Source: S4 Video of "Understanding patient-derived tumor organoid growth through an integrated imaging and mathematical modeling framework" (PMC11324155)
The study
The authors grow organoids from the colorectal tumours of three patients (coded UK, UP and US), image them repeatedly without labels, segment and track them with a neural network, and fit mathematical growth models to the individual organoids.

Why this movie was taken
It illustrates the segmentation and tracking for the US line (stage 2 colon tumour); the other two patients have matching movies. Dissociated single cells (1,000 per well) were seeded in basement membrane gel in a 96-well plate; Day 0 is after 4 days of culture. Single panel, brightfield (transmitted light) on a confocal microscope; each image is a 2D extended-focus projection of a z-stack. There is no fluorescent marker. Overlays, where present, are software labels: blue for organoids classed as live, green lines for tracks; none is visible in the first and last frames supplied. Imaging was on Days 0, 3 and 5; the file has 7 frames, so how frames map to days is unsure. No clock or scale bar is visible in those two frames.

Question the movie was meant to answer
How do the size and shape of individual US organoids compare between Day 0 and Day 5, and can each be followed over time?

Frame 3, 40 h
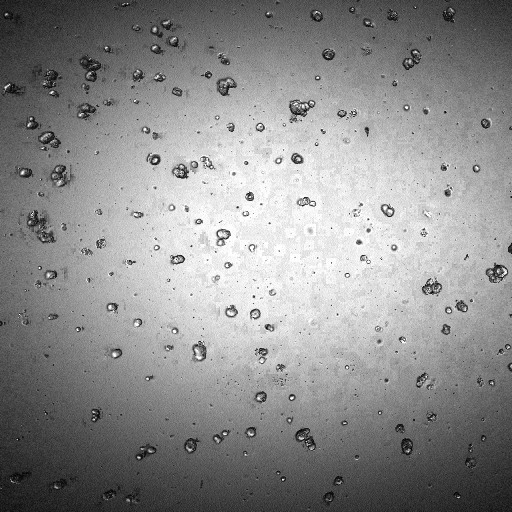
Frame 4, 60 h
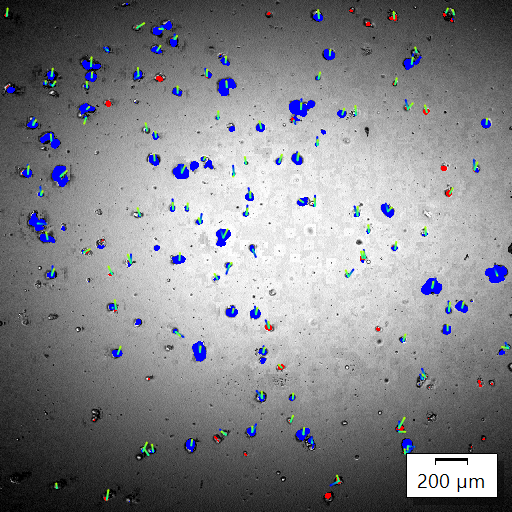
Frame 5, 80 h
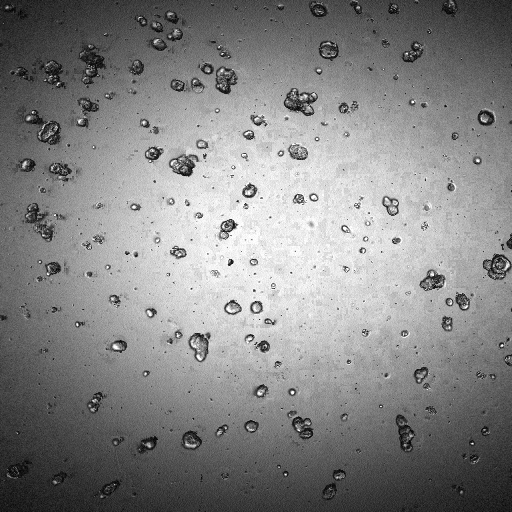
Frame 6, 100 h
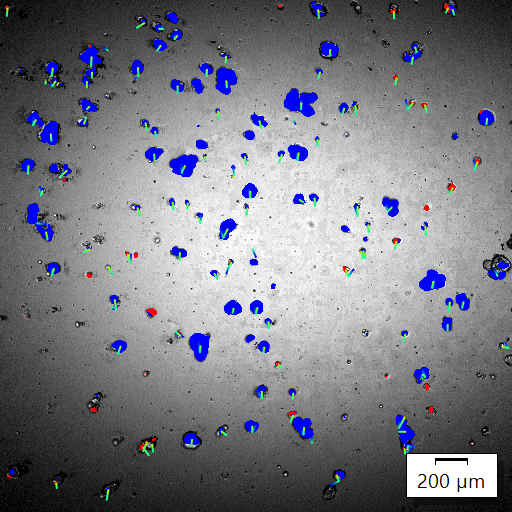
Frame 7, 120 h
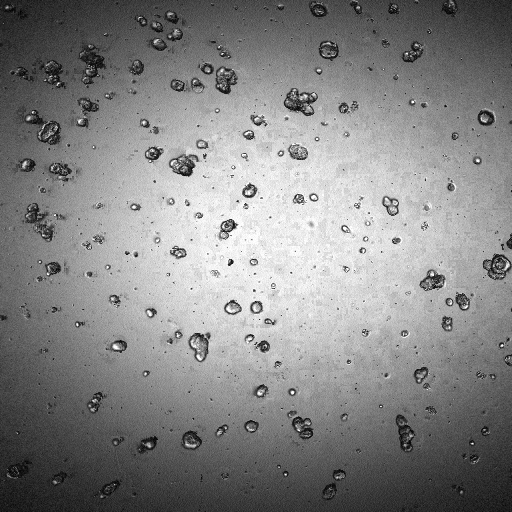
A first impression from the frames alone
A ragged, granular organoid becomes a smooth, lobed, growing one. Frames: this founder is small and irregular on Day 0. On presumed Day 3 it is ragged and granular, with debris-like material beside it and little or no live area. On presumed Day 5 it is a smoother three-lobed body about 90 µm across and classed live, while the fragment next to it stays small and carries the second label. Established knowledge: intestinal epithelium can extrude dying cells while the remaining cells divide. Inference: a ragged outline may mark a clone that is losing some cells while a surviving part regrows, so it need not mean a failing clone. If so, net size at one time point would hide turnover. A change in focus or in the projected view could also smooth the outline.

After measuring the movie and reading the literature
Growing tumour organoid beside a dead-looking fragment
One small colon-tumour organoid was larger at each of its three time points while a granular fragment, labelled dead by the software, appeared beside it; no failure and regrowth was seen, and whether the fragment came from the organoid is untested.

What cannot be shown comes first. No death marker, z-stack or intermediate image is available, so cell death, shedding and regrowth are untested. An indirect test for shedding was negative in this movie: four dead-labelled pieces lay within 6 pixels of a live body on Day 5, against 2.36 expected by shifting the labels (P = 0.21), and only one of the four, the target, had an empty place on Day 0.

The finding concerns one organoid at three time points. The movie has three distinct images, each with a labelled copy, and its last frame repeats the fifth; Fig 3A gives Days 0, 3 and 5. The body lies in the lower right, between the lobed clusters and the beaded chain.

It looks beaded on Day 3 and smoother and lobed on Day 5. Yet projected area rose from about 3500 to 5200 to 7050 square micrometres, in the same order at three of three thresholds, using a hand-drawn line to separate the fragment. The outline change is small in numbers: solidity 0.92 to 0.94, circularity 0.81 to 0.86. With the fragment included, its Day 3 texture was at the middle of 56 linked objects. Growth in both intervals is common, 48 of 71 linked US objects. A dip followed by regrowth was found in 2 of 71, so the method could register one. Nothing here shows this organoid failing and regrowing.

The fragment is real: its place was empty on Day 0 and it stayed beside the body on Days 3 and 5. It may be shed dead cells or debris that drifted in. UK and UP show more dead-labelled pieces near live bodies than chance, but 2 of 3 and 9 of 11 sit where something already lay on Day 0, and most touch the live label, which suggests split labels.

The 'founder' was two touching bodies with two tracks, both labelled dead on Day 0, so neither clonality nor true death is established. Of linked Day-0-dead objects, 42 of 71 were clearly live on Day 5, against 53 of 73 Day-0-live objects; stratified p = 0.054. The label is weak, though perhaps not empty.

The paper discards objects dead on Day 3 or 5 and describes merging and splitting errors, but I found no account of this body. Apoptosis within growing colorectal tumour organoids is already known from live imaging (PMC8346364). What remains is one ordinary, unverified example. Hourly 3D imaging with a caspase reporter would decide the fragment's origin.

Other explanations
1. Body shed dying cells while growing (source of the fragment): 0.35. For: new fragment, adjacent at both later times, red on Day 5. Against: dead-labelled pieces near live bodies are not above chance in US (4 vs 2.36, P = 0.21). UK (3 vs 0.76, P = 0.046) and UP (11 vs 1.42, no control of 500 as high) are enriched, but 2 of 3 and 9 of 11 have an occupied Day 0 position and most touch the live label, so split labels are likelier than shed debris.
2. Debris or an unrelated body drifted or settled there: 0.45. For: chance result above; it shifts relative to the body. Against: stays adjacent at both times.
3. Failure then regrowth: 0.06. Against: area up about 1.5-fold by Day 3. Dip-and-regrow is rare: 2 of 71 US, 1 of 62 UK, 1 of 54 UP, which linking errors could also produce. A dip inside an unseen gap is possible.
4. Focus or projection contributed to the smoothing: 0.35. For: weak numerical change. Against: local sharpness similar on Day 3.
5. Two founders merged: 0.4. For: two red objects and two tracks on Day 0. Against: they touch and may be one clone after 4 days of culture. 'Clone' is unproved.
6. Dead-to-live change is mainly classifier error on small objects: 0.7. For: 42 of 71 Day-0-dead linked objects were clearly live on Day 5 (US 13/26, UK 14/20, UP 15/25). Against: Day-0-live objects did better, 53 of 73; pooled Fisher p = 0.11, stratified p = 0.054, so the label may carry some information. No ground truth.
7. Different organoid on Day 5: below 0.05; neighbours keep their arrangement.

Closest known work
PMC8346364 (opened by keyword), nearest: live imaging of colorectal tumour organoid outgrowth; 'Apoptosis was readily detected during both stages of outgrowth' (days 4-6 and 9-11). Same: death inside growing patient-derived colorectal organoids at a similar age. Differs: nuclear imaging of single cells; no brightfield fragment. It also calls apoptotic events rare in its 3D Live-Seq datasets. PMC10060271, OrBITS (opened by keyword): dead organoids inflate brightfield area; debris may give false positives. PMC9645660, OrganoID (opened by keyword): brightfield tracking with a death stain; debris treated as artefact. What is left as new: only this one unverified brightfield example.

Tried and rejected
First segmentation script returned nothing; rerun. Automatic segmentation fused body and fragment on Days 3 and 5, so a hand-drawn line was used. Loose colour rules that could catch track lines were replaced by stricter ones. Shedding as a general pattern: tested and not above chance in US. Red-to-blue as biological recovery: dropped, as common in all three lines. The first version said labels were 'not detectably different' in predicting fate; narrowed, since the stratified test gives p = 0.054. Fragment texture had too few pixels. Nearest-neighbour linking within 6 px can mislink.

